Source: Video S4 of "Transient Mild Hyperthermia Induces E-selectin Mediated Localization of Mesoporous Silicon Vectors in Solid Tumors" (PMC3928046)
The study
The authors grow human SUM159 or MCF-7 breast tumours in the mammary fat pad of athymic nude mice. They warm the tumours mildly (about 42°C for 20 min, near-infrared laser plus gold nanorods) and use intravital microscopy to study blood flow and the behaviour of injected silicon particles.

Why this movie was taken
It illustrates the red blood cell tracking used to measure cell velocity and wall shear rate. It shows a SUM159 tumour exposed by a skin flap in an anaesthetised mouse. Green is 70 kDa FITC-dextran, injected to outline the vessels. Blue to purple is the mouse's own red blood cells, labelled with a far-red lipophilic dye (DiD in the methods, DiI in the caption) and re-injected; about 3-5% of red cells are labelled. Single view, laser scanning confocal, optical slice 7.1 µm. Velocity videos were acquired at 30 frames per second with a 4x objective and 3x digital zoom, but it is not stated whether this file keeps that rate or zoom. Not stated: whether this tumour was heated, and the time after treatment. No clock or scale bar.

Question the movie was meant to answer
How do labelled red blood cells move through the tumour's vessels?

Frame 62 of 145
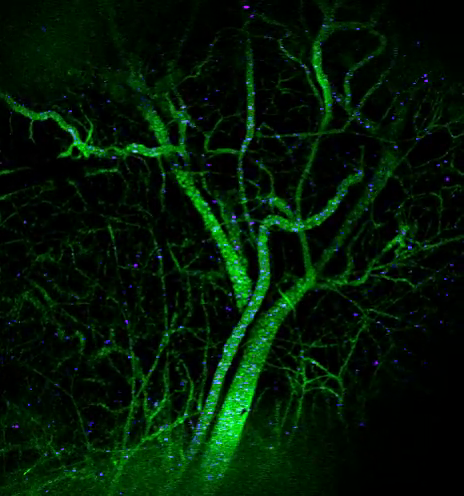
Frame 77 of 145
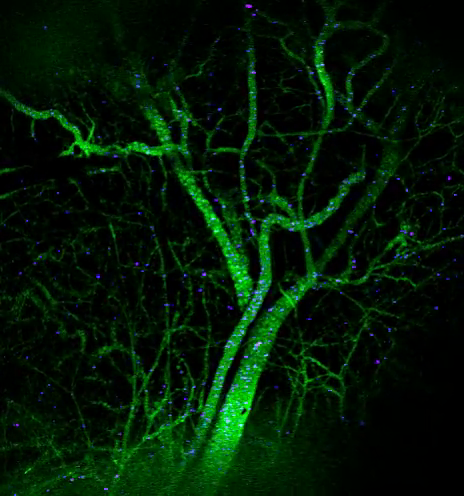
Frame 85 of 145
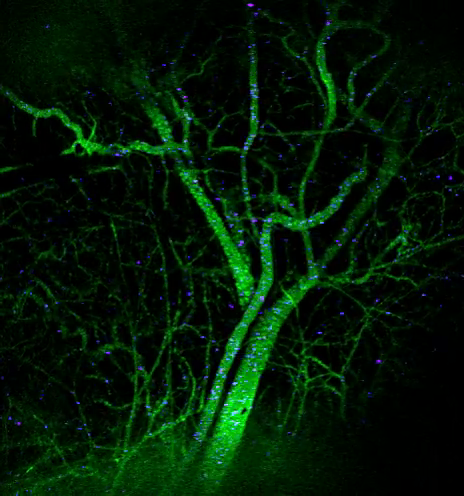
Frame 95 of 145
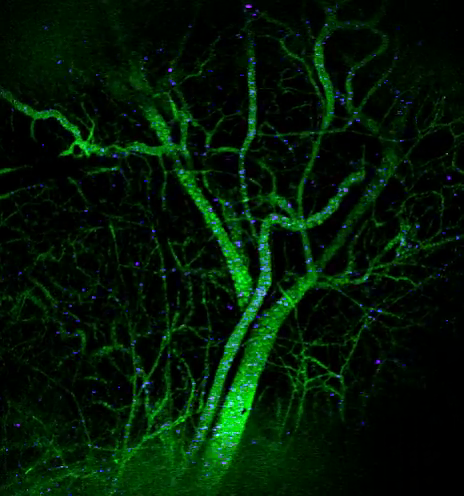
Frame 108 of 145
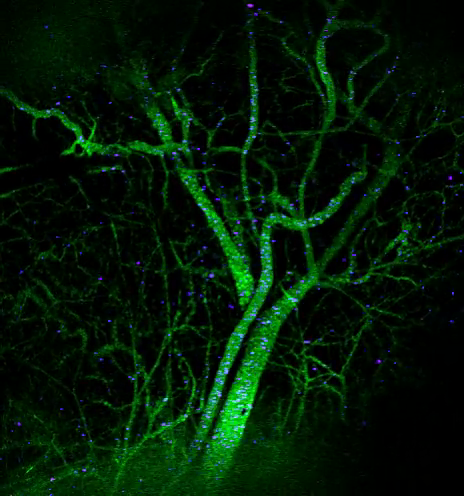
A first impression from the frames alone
An open tumour vessel creeps, stalls, reverses and becomes briskly perfused within one recording. Seen: labelled red cells creep toward the far side, stop at about frames 65-70, then return along the same lumen and accelerate to about two thirds of a vessel width per frame. The plasma mottling left by unlabelled cells turns with them, and the wall does not visibly narrow or close. Established: a connecting segment with similar end pressures can reverse after a small pressure change, and tumour flow is known to fluctuate. Inference: the driving pressure along this segment changed sign. Wall shear there would pass through zero and change sign, so one velocity and shear value cannot describe this vessel, nor predict how injected particles would adhere in it.

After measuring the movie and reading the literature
Blood reverses direction in one tumour vessel segment
In one short recording of a mouse tumour, labelled red blood cells in one vessel segment creep one way, stop together and then stream back the other way; all five cell tracks that could be followed through the stop turned round.

A segment of vessel near the top right of this tumour changes the direction in which it carries blood. After removing repeated frames (145 in the file, 116 distinct) and aligning the tissue, I plotted labelled-cell position along the vessel against time. Cells creep toward the far side at about half to one pixel per frame, stop near frame 68, and return. Automated linking found five tracks spanning the stop, and all five reversed, at each of three settings. Across all tracks in the segment, 17 of 18 moved up before frame 62 and none down; 5 of 7 moved down in frames 74-100 and none up (strict setting). By frames 128-135 flow is about six pixels per frame. A stuck cell in the same vessel stays within half a pixel (median) through frame 104, mirrored frames do not match, and steps near the turn are too small for aliasing.

What went against my reading: late tracks in the segment are mostly but not all downward (3/2/8 top/still/bottom at the loosest setting), and the plasma mottling turns with the cells only as far as frame 86, weakly. My idea that the top of the vessel keeps its old direction, with a flow divide at a side branch, rests on correlation in frames 121-137 and one slow cell; automated tracks there are few and mixed. I hold it at about 65%.

The cause is untested. Reversal implies that the pressure drop along the segment changed sign, but pressure was not measured. A horizontal vessel at left nearly stops in frames 61-71 and then speeds up without reversing, so a wider change is possible. Measured width varies by 12-20%, close to resolution. Handling, breathing, anaesthesia, upstream tone and network instability all remain open as triggers.

The paper does not report this. It follows each cell over 3-5 frames and plots one non-negative shear value per vessel. For this segment that value would depend on when it was taken; an effect on particle adhesion is untested. The other movies could not test recurrence.

Theory predicts that redundant connecting vessels can carry flow either way, and fluctuating red cell flow in tumours is cited as established. I judge this a well-documented example of a known kind of behaviour: one segment, one animal, treatment unknown.

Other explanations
1. Frame aliasing (about 2%). For: late steps are large. Against: steps around the turn are 0-2 px/frame, far below cell spacing, lag-1 and lag-2 agree in strong windows, and single tracks are continuous through the turn.
2. Tissue drift or stage jump (about 1%). For: a jump of about 6 px at frames 37-38. Against: the turn comes 30 frames later and the stuck cell's median moves by 0.5 px while tracked cells move tens of px.
3. Forward-then-backward playback or splice (under 1%). Against: mirrored frame pairs about the turn show no excess similarity; another vessel keeps its direction.
4. Local constriction and release as sole cause (about 10%). For: width dips about 12-14% and later widens. Against: a sign change needs a change in end pressures; the width change is near resolution.
5. Handling, compression, breathing or anaesthesia as trigger (about 35%). For: field shifts, and a second vessel stalls at the same time. Against: no physiological record; the jump does not coincide with the turn.
6. Self-generated network oscillation as trigger (about 10%). For: predicted for redundant connecting vessels. Against: one turn only, no cycle seen.

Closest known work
Nearest opened: PMC9270315 (passages), a model in which a redundant vessel joining two branches can carry flow either way or none, with oscillations, proposed for tumours. Same motif and either-way flow; it is theory, and no oscillation is shown here.
PMC7668105 (passages): DiD-labelled red cells used to assign flow direction in mouse tumour vessels. Same label; no reversal in the passages read. It cites work linking red-cell-flux fluctuations to tumour oxygen instability (Kimura 1996), not opened.
PMC8426228 (word search): flow directions by first-pass imaging; no reversal passage found.
PMC2921873 (Kamoun 2010) and PMC2149984 (Dewhirst 1996): tried, not in the open collection.
PMC7793090: search abstract only.
Flow reversal in single tumour vessels is, from general knowledge, described in older intravital work; I could not confirm it in an open text. What is left as new: a tracked example in one SUM159 vessel segment, absent from the source paper.

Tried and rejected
Narrow lower continuation, thin parallel vessel and main artery-like vessel as directional references: too fast or dense to sign. Mirror-frame playback test: negative. Guided ridge tracing hopped between tracks and failed on the stuck-cell control (range 18.5-75.5); replaced by automated linking and a windowed control. Track test of the late flow divide: weak and dependent on the linking setting, so that claim was lowered. Green mottling after frame 86: no usable correlation. Loop at right: small turn near frame 100 by eye only. True speed not computed: frame rate and zoom unstated. Eight literature searches found no direct observation of reversal in a tumour vessel.

